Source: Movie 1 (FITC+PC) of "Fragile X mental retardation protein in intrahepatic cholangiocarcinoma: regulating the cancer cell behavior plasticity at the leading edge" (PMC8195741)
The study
The authors examine FMRP in patient tumours and in human cholangiocarcinoma cell lines, raise or lower its level, and test migration, invasion and matrix degradation.

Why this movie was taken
It follows the protein in living cells, alongside staining of fixed cells. HuCCT cells (a human intrahepatic cholangiocarcinoma line) were transiently transfected with a plasmid for human FMRP fused to eGFP, placed in fibronectin-coated chambers and imaged from 24 h after transfection. Green (FITC channel) is FMRP-GFP; grey is phase contrast, showing all cells, including those without visible green. Single panel, both channels overlaid. Epifluorescence, 20× original magnification, one image every 10 min for 12 h, played at 4 frames per second. No scale bar or clock is visible in the frames checked. A separate movie shows control cells expressing eGFP alone.

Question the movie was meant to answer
Where in living cells is FMRP-GFP found, and does its distribution change over time?

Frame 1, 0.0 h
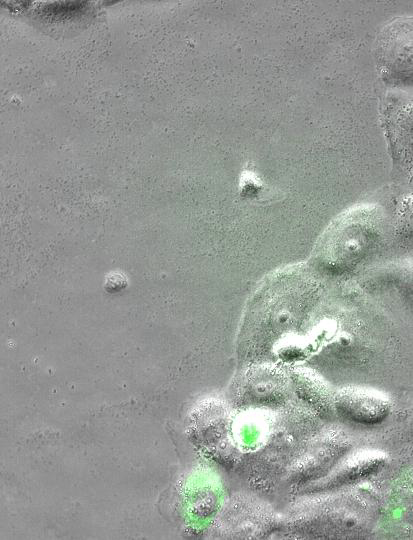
HuCCT cells are bile-duct carcinoma cells that keep some epithelial habits: here they form a cohesive island whose border cells spread thin lamellae onto open fibronectin, where integrins can anchor actin-driven protrusion. FMRP, known from other work, binds selected mRNAs through its KH domains and RGG box, associates with ribosomes, often restrains translation, and travels in RNA granules, so it can influence where proteins are made. It can enter the nucleus but is mostly cytoplasmic at steady state. The experiment asks whether FMRP-GFP stays spread through the cytoplasm, gathers in granules or reaches protruding edges as cells move.

One day after transfection, only a few cells clearly express the fusion, as expected from transient plasmid uptake. At the island's margin, one strongly expressing cell fills its cytoplasm with FMRP-GFP around a much dimmer, probably nuclear, region. Another cell, deeper in the island, carries weaker diffuse signal plus a compact bright focus, which could be an RNP assembly or overexpression aggregate. A rounded, refractile cell also holds intense signal; it may be mitotic, detaching or dying, and its thickness and halo obscure localisation. The faint signal over the spread border cells extends onto bare substrate, so it is probably background and not evidence of FMRP at their edges.

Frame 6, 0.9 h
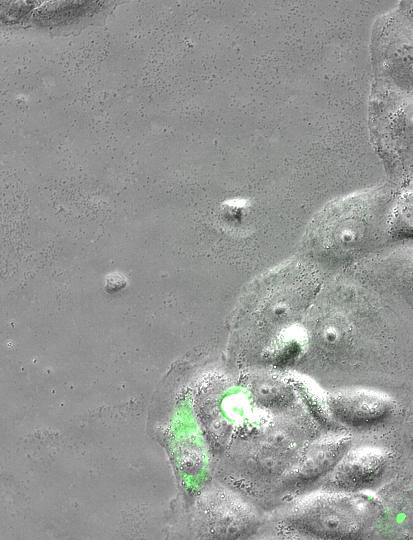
The strongly expressing border cell is migrating along the island's edge: it elongates and its whole body advances, with the nucleus trailing in the rear half, the usual arrangement when actin protrusion at the front is coupled to myosin contraction behind. FMRP-GFP moves with it, still cytoplasmic and largely excluded from the nucleus. It fills the tapered front, but the volume of cytoplasm ahead of the nucleus could explain this without active transport. The thin lamella spreading beside this cell and its unlabelled neighbour shows no clear signal, though thin regions give little fluorescence.

The rounded cell changes abruptly at about 0.3 h, throwing out a cluster of bleb-like bodies. In the FITC channel alone its FMRP-GFP stays one compact, very bright mass with weaker signal in the blebs, so the rim seen in the overlay is made by the saturated phase halo and does not show the protein moving. A contractile cortex could bleb in this way during mitosis, detachment or early apoptosis; no daughters form, and its fate is open.

The deeper cell's focus persists as its diffuse signal weakens, but haze fades over bare substrate too, so recruitment into the focus cannot be inferred.

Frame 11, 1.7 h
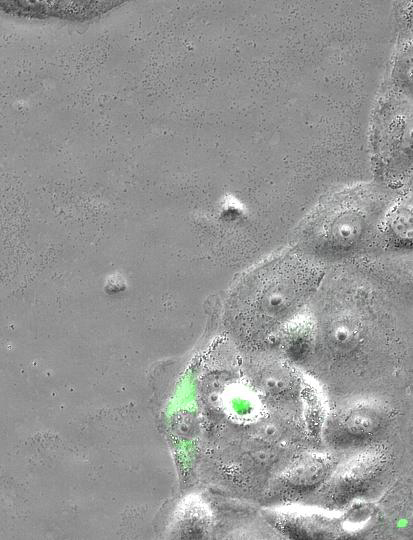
The migrating border cell is bringing its nucleus forward, probably through actomyosin forces transmitted to the nuclear envelope. The nucleus advances further than the front, moving from the rear half towards mid-cell, as the body narrows and a thin tail remains behind. FMRP-GFP now looks split into a dense wedge ahead of the nucleus and a patchier pool behind; in the FITC channel alone, thin cytoplasmic rims still join them past the nucleus. Because the nucleus nearly spans the narrowed cell, displaced cytoplasm can explain this without directed transport; the brighter front could simply be thicker.

The rounded cell contracts abruptly between 1.4 and 1.5 h, and its bleb-like bodies merge into a smoother, compact outline. Its FMRP-GFP remains one dense mass, with a slightly smaller projected area, so the apparent shift from rim to centre in the overlay comes from the changing halo. Cortical contraction fits; whether the cell is dying, detaching or in mitosis cannot be told.

An unlabelled cell behind the migrating cell's tail also thickens after 1.4 h, probably contracting; a focus shift may exaggerate this. The deeper cell's FMRP focus persists, unchanged in position.

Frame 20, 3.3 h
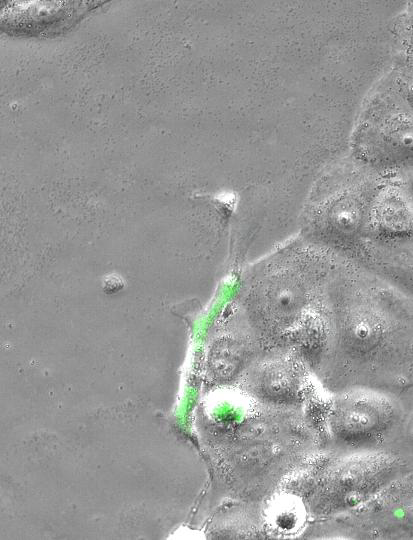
The migrating border cell now extends faster than it retracts: its front advances along the island margin about twice as far as its nucleus and rear, stretching the body into a narrow strap. A thin tether persists behind it, so incomplete detachment may be holding back the rear. FMRP-GFP follows the lengthening cytoplasm nearly to the front of the cell body and lies in two pools either side of a single nucleus that now spans the strap, which favours passive filling. Fine strands ahead, reaching a small refractile body on the substrate, carry only a trace of FMRP-GFP, seen in the FITC channel alone by 3.3 h.

Two unlabelled cells at the tether's far end round up by about 2.4 h, supporting real contraction over a focus shift. Mitotic entry or detachment could explain this; neither has visibly divided.

The rounded FMRP-expressing cell also remains undivided. In the FITC channel alone it holds a dense bright core, and by 3.3 h dimmer cytoplasm around it, so the one-sided signal in the overlay partly reflects the halo. The deep bright focus persists; a fainter second one, present beside it since the start, could be an RNP assembly or an aggregate.

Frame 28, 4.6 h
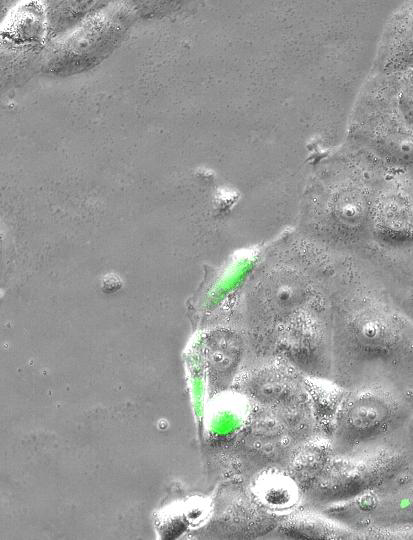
The strap-like border cell is stretched almost to breaking between an advancing front and a held rear. Its front advances and swells until about 3.8 h, then stalls while the rear stays near its old position; the cytoplasmic neck between them thins until its signal is almost lost by 4.6 h. Opposing traction could draw cytoplasm out of the neck. The FITC channel alone shows one nucleus, in the rear body, and an FMRP-GFP-filled neck leading to a front swelling without a nucleus, so this is a single cell with displaced cytoplasm and its front could still be shed as a fragment.

The front also sends out a thin process with a flared tip by 3.8 h, which swings toward the neighbouring margin. By 4.5 h its stalk is gone, apparently leaving a remnant there. Faint FMRP-GFP is detectable in the flared tip and then in the remnant, while the thin stalk shows almost none, so cytoplasm containing the protein did enter this protrusion; thickness could explain why only the tip shows it.

The rounded cell remains undivided, but its FMRP-GFP-filled outline enlarges and a dimmer compartment appears beside its dense core. The bright deep focus persists; the fainter one now sits in a round, vacuole-like body, making an ordinary RNP granule less likely.

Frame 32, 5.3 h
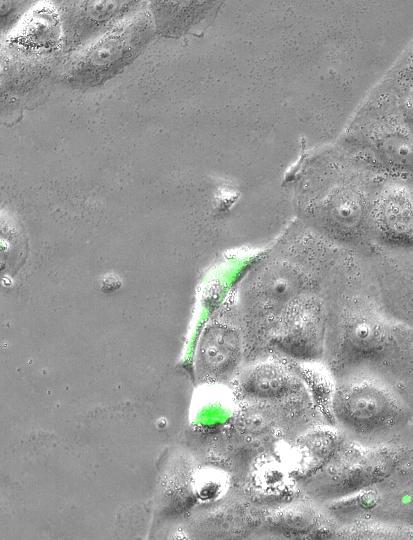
The strap-like border cell is pulling its rear and nucleus forward: its neck refills with FMRP-GFP by 4.8 h. The front barely advances while the rear retracts steadily after about 4.8 h, fitting actomyosin contraction with release of rear adhesions. Between 5.0 and 5.3 h the nucleus, now a rounded dim body, moves quickly from the rear toward mid-cell. FMRP-GFP fills cytoplasm ahead of and behind it, so its shifting pools track cell shape and do not demonstrate transport.

One rounded unlabelled cell blebs by 5.1 h and becomes two-lobed by 5.3 h. Late mitosis with cortical blebbing or apoptotic fragmentation could do this; respreading daughters would favour division. Its neighbour near the margin spreads a thin lamella, arguing against death there.

The rounded FMRP-expressing cell still does not divide. In the FITC channel alone its signal fills a larger, squarer body than before, with small dim compartments along one edge, so it may be settling onto the substrate or swelling; the one-sided mass in the overlay is produced by the halo. The bright deep focus persists.

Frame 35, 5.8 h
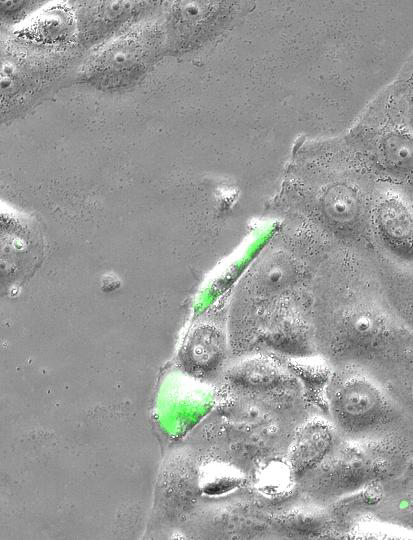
The rounded FMRP-expressing cell is reattaching and spreading, so it is alive, though why it rounded remains unknown. By 5.5 h a broad, thin lamella, almost certainly its own, reaches onto open fibronectin. The outer edge then holds roughly steady while the cell body advances into it and becomes angular, as when new adhesions give traction. As the cytoplasm flattens, the FITC channel alone resolves a bright compact core and several dark round compartments, probably vacuoles and the nucleus, inside otherwise filled cytoplasm. The lamella carries only faint FMRP-GFP, less than a tenth of the body's signal, with a slightly brighter arc at its outer edge. A thicker, ruffled edge could make that arc, so edge recruitment is not shown.

The strap-like cell withdraws its tail, fastest after 5.5 h, while its front gains less ground. FMRP-GFP drains from the tail and gathers behind the nucleus, fitting bulk flow during actomyosin-driven rear retraction.

The blebbing unlabelled cell rounds into one compact body without respreading daughters, which weakens the division reading. The bright deep focus persists.

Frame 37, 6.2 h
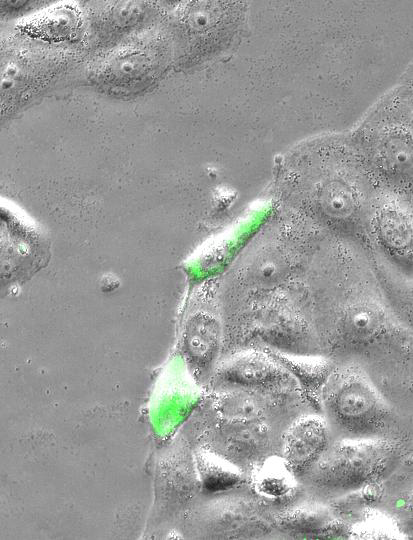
The strap-like border cell is completing a contraction cycle: its rear advances about twice as far as its front, so the body shortens and thickens around the nucleus. By 6.0 h the rear has become blunt, with fine fibres left on the substrate and a thin tether still behind it, as when actomyosin tension releases most, but not all, rear adhesions. A nucleus with two prominent nucleoli is now clear, and in the FITC channel alone FMRP-GFP surrounds it completely, joining the front and rear pools, which favours cytoplasmic filling over directed transport. A few small brighter points stand out in its cytoplasm, possibly RNA granules.

The respreading FMRP-expressing cell narrows and tapers toward the tether, probably polarising. Its cytoplasm is not uniform: the bright core seen during spreading persists beside several dark round compartments, of which the largest may be the nucleus.

The formerly blebbing unlabelled cell shows granular contents beneath a bright cap by 6.2 h, its fate unresolved. Its neighbour becomes angular, consistent with re-adhesion. Farther up the margin, an unlabelled border cell replaces a folded edge with a smooth lamella. The bright deep focus persists.

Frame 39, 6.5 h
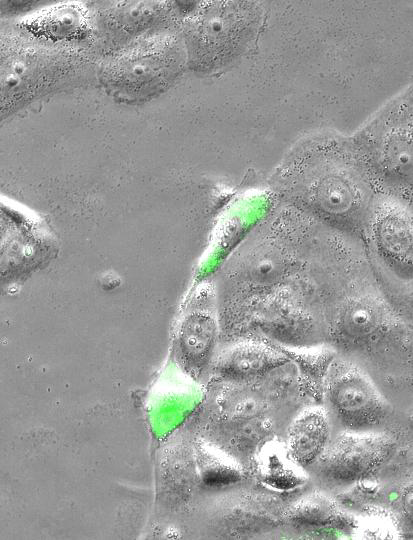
The strap-like border cell keeps drawing its nucleus forward against a nearly stalled front, so cytoplasm is packed ahead of the nucleus and the front broadens. Its blunt rear tapers into the remaining tether by 6.3 h, fitting traction on one persistent adhesion. FMRP-GFP forms a broad front pool and a tapered rear pool, joined by thin rims as the nucleus fills the narrowed body, another shift that follows cell shape. A thin spike rises from the front toward open substrate by 6.5 h, probably new actin protrusion, without clear FMRP-GFP.

The formerly blebbing unlabelled cell widens at its base and becomes wedge-shaped, with granular contents extending into its bright cap. Re-adhesion now seems likelier than apoptosis, though its fate remains open.

Across the gap, unlabelled island cells advance steadily together, nuclei keeping pace with their edge, as in collective migration. The respread FMRP-expressing cell stays angular, with its bright core and dark compartments. By 6.3 h another FMRP-GFP cell moves into view deep in the island, with diffuse signal and a few small brighter bodies. The bright deep focus persists, drifting slightly toward the margin, perhaps carried by its cell.

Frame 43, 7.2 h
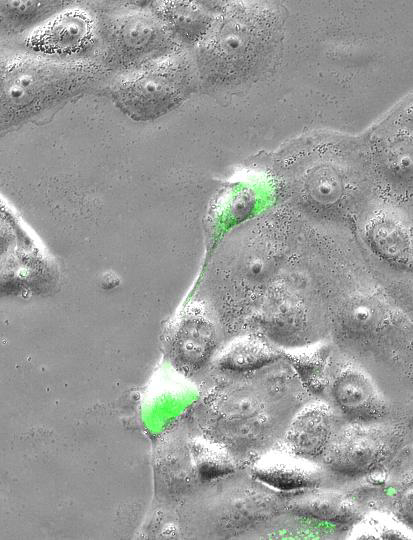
The migrating border cell draws its nucleus and most of its cytoplasm into a compact front body but does not release its rear attachment. Its nucleus advances well ahead of the modest gain at the front, and the rear thins, fastest from 6.7 to 7.0 h, into a taut tail still anchored beside the neighbouring cell. Actomyosin contraction against a persistent adhesion probably explains this. As the body widens, FMRP-GFP surrounds a clearly dimmer nucleus, again following cytoplasmic space. Some FMRP-GFP remains in the tail, so a narrow process can carry detectable protein, although trapped cytoplasm explains this without active transport.

The formerly blebbing unlabelled cell flattens into a lens by 7.0 h, strengthening re-adhesion over apoptosis. Across the gap, the island's edge and nuclei keep advancing; one granular cell there has weak perinuclear FMRP-GFP, visible only in the FITC channel alone.

Deeper in the island, the newly arrived labelled cell shows more of its speckles as it moves into view. In the FITC channel alone they are discrete bodies, the brightest about four times above the cytoplasm between them, lying within plain diffuse signal, so they are not a display-threshold effect. Granules and overexpression aggregates both fit. The bright focus persists.

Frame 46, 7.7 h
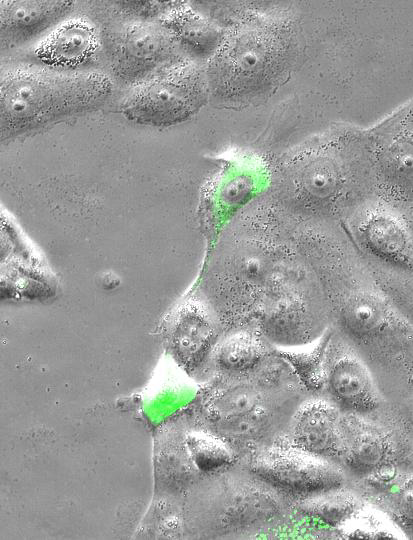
The migrating border cell shifts its nucleus and front forward by similar distances, so forward traction has probably taken over from the earlier packing of its body. Its tail stays anchored, and FMRP-GFP there becomes thinner and patchier, as if cytoplasm is draining forward. Around the nucleus FMRP-GFP forms a complete ring, a clear view of nuclear exclusion. A thin, ribbed lamella, faint at 7.5 h and plain by 7.7 h, rises ahead of this cell and is probably its own; it is at the limit of FMRP-GFP detection. The opposing island keeps advancing and the gap closes, without clear contact.

The formerly blebbing cell pulls away from its neighbour and shows a nucleus with nucleoli by 7.7 h, making apoptosis unlikely. A larger unlabelled cell deeper in the island flattens steadily, losing its halo.

The deep speckled cell changes abruptly. Between about 7.4 and 7.5 h its smooth peripheral signal breaks up into separate bodies, and by 7.7 h about 23 bright bodies are resolved, compared with 8 at 7.2 h, roughly ten times above the cytoplasm between them. Condensation of FMRP-GFP into assemblies would explain this; FMRP is known to join stress granules (PMC11047961), but overexpression aggregation fits equally. The nearby compact focus stays sharp, so a focus shift is unlikely to be the whole cause.

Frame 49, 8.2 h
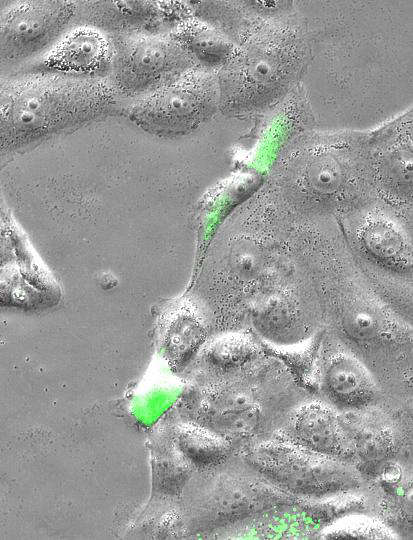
The migrating border cell lunges forward from a nearly stationary nucleus, which reverses its earlier compaction: probably, actin-driven spreading made new adhesions, and cytoplasm then flowed in. Its front gains little until 7.9 h, then FMRP-GFP runs into the thin ribbed lamella by 8.1 h and fills a broader strap by 8.2 h. In the FITC channel alone a trace is already in the lamella at 7.9 h, and at 8.1 h a fading gradient reaches its flared, granular tip before the front pulls back slightly. FMRP-GFP therefore accompanies the protrusion to its end, but it arrives after the lamella forms and is weakest at the tip, which fits filling and not edge concentration. The tip now meets or overlaps the still-advancing opposing island.

As the body narrows, the nucleus again divides FMRP-GFP into two pools, and small bright points stand out in the rear one. The tail stays anchored but loses most of its signal, supporting forward drainage.

The respread FMRP-expressing cell shifts outward with its neighbour, and a small FMRP-GFP-filled point lies alongside that neighbour by 8.2 h. In the deep speckled cell, bright, discrete bodies persist in every frame and brighten further, so they are real structures; whether granules or aggregates is open.

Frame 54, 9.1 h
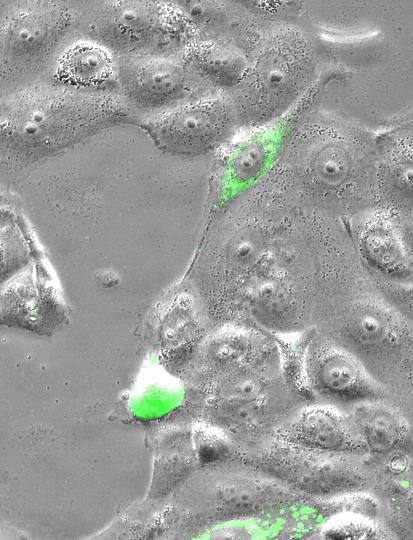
The migrating border cell relaxes from a narrow strap into a spindle, then sends out a new leading process. Between 8.2 and 8.4 h its body widens abruptly and its nucleus broadens, probably as squeezing eases. The nucleus moves forward until about 8.7 h, then stalls. FMRP-GFP fills the cytoplasm opening beside it and again surrounds a dim nucleus, so its distribution still follows cell shape. One or two faint points lie inside the nucleus, near the nucleoli; FMRP has nucleolar localisation signals (PMC11047961), but out-of-focus cytoplasm could also give points. Ahead, a thin process threads between the islands from 8.7 h and ends in a small flare by 9.1 h. The FMRP-GFP front barely advances; in the FITC channel alone a trace is visible in the flare, far weaker than the body. The opposing island now meets this cell's flank; the tail stays anchored.

The respread FMRP-expressing cell loses its corners and becomes teardrop-shaped, probably contracting.

The deep speckled cell moves further into view and shows a bright perinuclear arc beside a dark nucleus. Its separate bodies remain distinct from this arc, fitting assemblies or overexpression aggregates.

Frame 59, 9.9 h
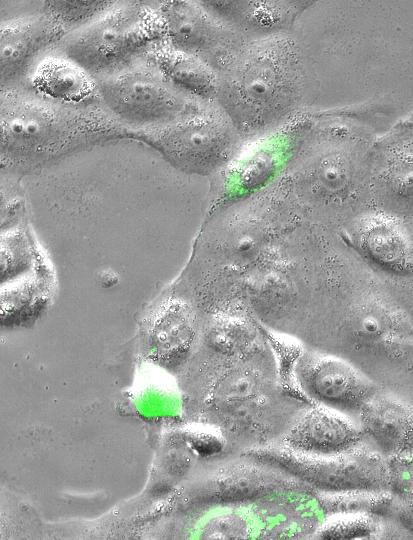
The migrating border cell is probing open fibronectin beyond the two islands without moving its body there. Its leading process fans out by 9.3 h, bends sharply along the neighbouring margin by 9.4 h, then thins into a long strand, perhaps because new adhesions are weak or steered by that neighbour. The nucleus stays almost level with adjacent nuclei while the cell body shortens from a spindle to an oval with a brighter halo, consistent with contraction or squeezing as the opposing island presses in. FMRP-GFP remains around the nucleus and withdraws from the tapered front. In the FITC channel alone it is faint in the fan at 9.3 h and along the process at 9.4 h, then fades as the strand thins, so only sparse protein accompanies this probing. A tiny spot persists in the anchored tail.

The respread FMRP-expressing cell alternately narrows and broadens, probably through cortical contractility, without clear net spreading.

In the deep speckled cell, the FMRP-GFP bodies become fewer and larger: their median area nearly doubles while the resolved count falls from 23 to 19 by 9.9 h. Merging or growth of assemblies would do this, although more of the cell has come into view.

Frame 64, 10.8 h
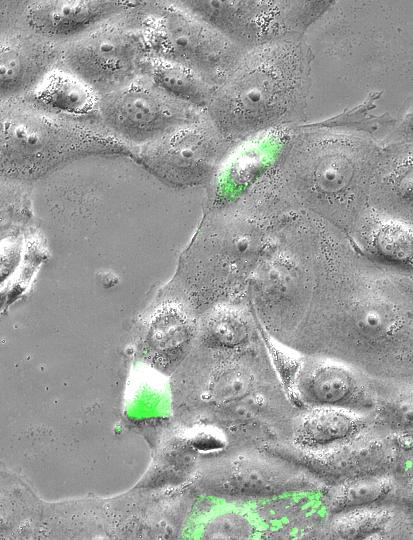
The migrating border cell is still probing open fibronectin while its body stays squeezed between the islands. Its strand re-expands, swings away from the neighbouring margin, and by 10.6 to 10.8 h splits into a branched, ragged tip, as when protrusions adhere unevenly and partly withdraw. The body shortens and its nucleus becomes rounder and brighter, fitting contraction or compression as the opposing island presses closer. In the FITC channel alone FMRP-GFP still rings the nucleus, so the front and rear pools of the overlay are partly made by the halo. Signal in the branched process is at the limit of detection, so probing continues without clear delivery there. The tiny spot persists in the anchored tail.

The respread FMRP-expressing cell alternates between teardrop and angular shapes, probably under cyclic cortical tension. By 10.8 h a small FMRP-GFP-positive body lies just outside it, perhaps a bleb or shed fragment.

In the deep speckled cell, bodies and the perinuclear arc persist, with no further steady fall in number, so merging is not continuing at the earlier rate. They belong to one cell around one dark nucleus.

Across the gap, a thick cell abruptly draws back and becomes ribbed after 10.5 h. It carries weak FMRP-GFP, visible in the FITC channel alone, which is pushed either side of its nucleus as it narrows.

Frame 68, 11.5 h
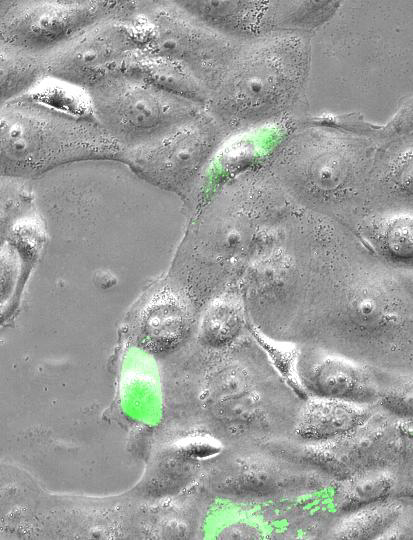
The respread FMRP-expressing cell elongates along the island's margin: it narrows by 11.0 h, then lengthens from 11.3 h as its halo shrinks, which fits flattening with renewed adhesion. FMRP-GFP fills the body to both ends throughout; as the cell thins by 11.5 h its projected area grows, its signal is less saturated, and a dark compartment becomes visible near one end. A ragged lamella on its open side shows at most faint FMRP-GFP. The small positive body seen outside it is against its flank at 11.0 h and then gone, so a retracting bleb or process is likelier than a shed fragment.

The migrating border cell gives up its branched probe. A swelling travels steadily back along the strand, suggesting membrane and cytoplasm being withdrawn, while the strand settles against the neighbouring margin. Its body lengthens rearward, and FMRP-GFP behind the nucleus stretches into a taper with small bright points, again following shape.

In the deep speckled cell, bodies move together with the perinuclear arc and line up in elongated rows toward its far end. They stay sharply brighter than the cytoplasm between them, so they are separate structures; alignment along cytoskeletal tracks or stretching of the cell could order them. The separate compact focus leaves the field at about 11.3 h.

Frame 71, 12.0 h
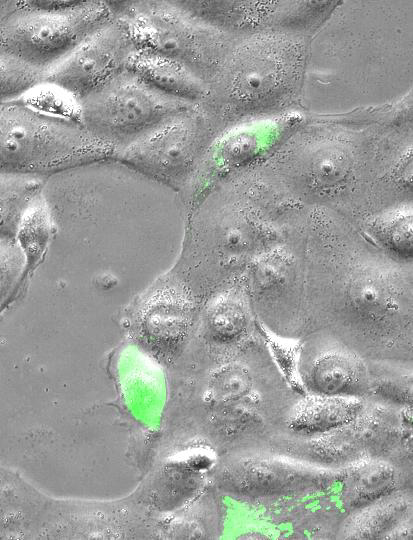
The migrating border cell finishes withdrawing its probe and relaxes. The swelling on the strand reaches the cell's front by 11.8 h, supporting retrieval of membrane and cytoplasm. The body then flattens, probably as squeezing or contraction eases, and its nucleus loses its halo to show clear nucleoli. In the FITC channel alone FMRP-GFP surrounds the nucleus and runs continuously into the rear taper, with small bright points; the breaks seen in the overlay mark dimmer, thinning cytoplasm.

The respread FMRP-expressing cell draws into a pointed spindle, probably polarising along the margin. FMRP-GFP fills it to both tips, but its ragged lamella shows at most faint signal. In the deep speckled cell, rows of discrete bodies persist and shift with the perinuclear signal.

Over 12 h, FMRP-GFP stays mainly cytoplasmic. In the migrating cell its distribution largely follows cell shape, and thin processes carry only sparse protein, without proof of leading-edge delivery. In the deep cell it gathers into real bodies from about 7.5 h; without an RNA or granule marker, RNA granules cannot be told from overexpression aggregates. In cells expressing eGFP alone the nucleus is about twice as bright as the cytoplasm, so the fusion's nuclear exclusion is not a property of GFP.

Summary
HuCCT cells combine cohesive epithelial movement with single-cell migration. Islands spread across fibronectin from 0 to 12 h, and opposing margins narrow the gap and meet beside the migrating FMRP-GFP cell by about 9.1 h. That cell travels along its island's edge in cycles: it stretches to about 4.6 h, draws in its rear by 6.5 h, and lunges at about 8.2 h. Its nucleus stalls near 9 h, and it then probes open substrate before withdrawing its process by 12.0 h. Actin protrusion, adhesion turnover and actomyosin contraction probably drive this, with a persistent tail resisting. A second, rounded FMRP-GFP cell respreads from about 5.5 h and becomes spindle-shaped by 12.0 h. A third, deep in the island, moves into view from about 6.3 h, and its FMRP-GFP gathers into bright bodies at about 7.5 h.

FMRP, known elsewhere to bind mRNAs and often restrain their translation, could influence where proteins are made. In the migrating cell the fusion fills the cell body, splits when the nucleus spans a narrowed cell, and rejoins when the cell widens. Function cannot be read from location alone.

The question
The movie answers this partly. FMRP-GFP is mainly cytoplasmic, with a dim nucleus throughout the migrating cell's journey. In the eGFP-alone movie the nucleus is instead about twice as bright as the cytoplasm, so the exclusion belongs to FMRP. In the migrating cell, distribution changes mostly with shape: two pools at 3.3 and 8.2 h, a ring at 7.7, 9.1 and 12.0 h. It reaches the lunging lamella's tip at 8.1 h, after the protrusion forms. The FITC channel alone shows traces in the thin processes at 3.8 to 4.6 h and 9.1 to 9.4 h, far weaker than the body, which argues against strong edge enrichment but not against sparse delivery. In the deep cell, distribution changes independently of simple filling, from partly diffuse to discrete bodies. Few labelled cells were followed, bright regions are saturated, and some apparent shifts in the overlay come from phase halos.

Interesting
First, a rounded, bleb-bearing FMRP-GFP cell survives and respreads without dividing (0.3 to 5.5 h), holding a bright core and dark round compartments. This could be reversible adhesion loss, transfection stress or a failed mitosis. Survival is certain, the cause is not. A strongly expressing eGFP-alone cell also shows dark compartments, so these need not depend on FMRP. DNA, membrane and caspase reporters would separate the causes.

Second, the deep cell's smooth signal breaks into many discrete bodies within about 20 minutes near 7.5 h; these enlarge by 9.9 h and form rows by 12.0 h. Stress-induced RNP assembly is plausible, because FMRP is known to join stress granules (PMC11047961), but overexpression aggregation is as likely, and bright clumps also appear in the eGFP-alone movie. The change is clear, its nature is not. G3BP and RNA probes, photobleaching and endogenous tagging would test it.

Third, the opposing island's margin forms a smooth, concave arc spanning several cells at 9.1 and 12.0 h. In other epithelia such edges can carry a contractile actomyosin cable. The arc is clear, but a cable is only moderately likely, because strong lateral adhesions could also shape it. Live actin and myosin imaging, followed by laser cutting of the edge, would show whether tension is shared.

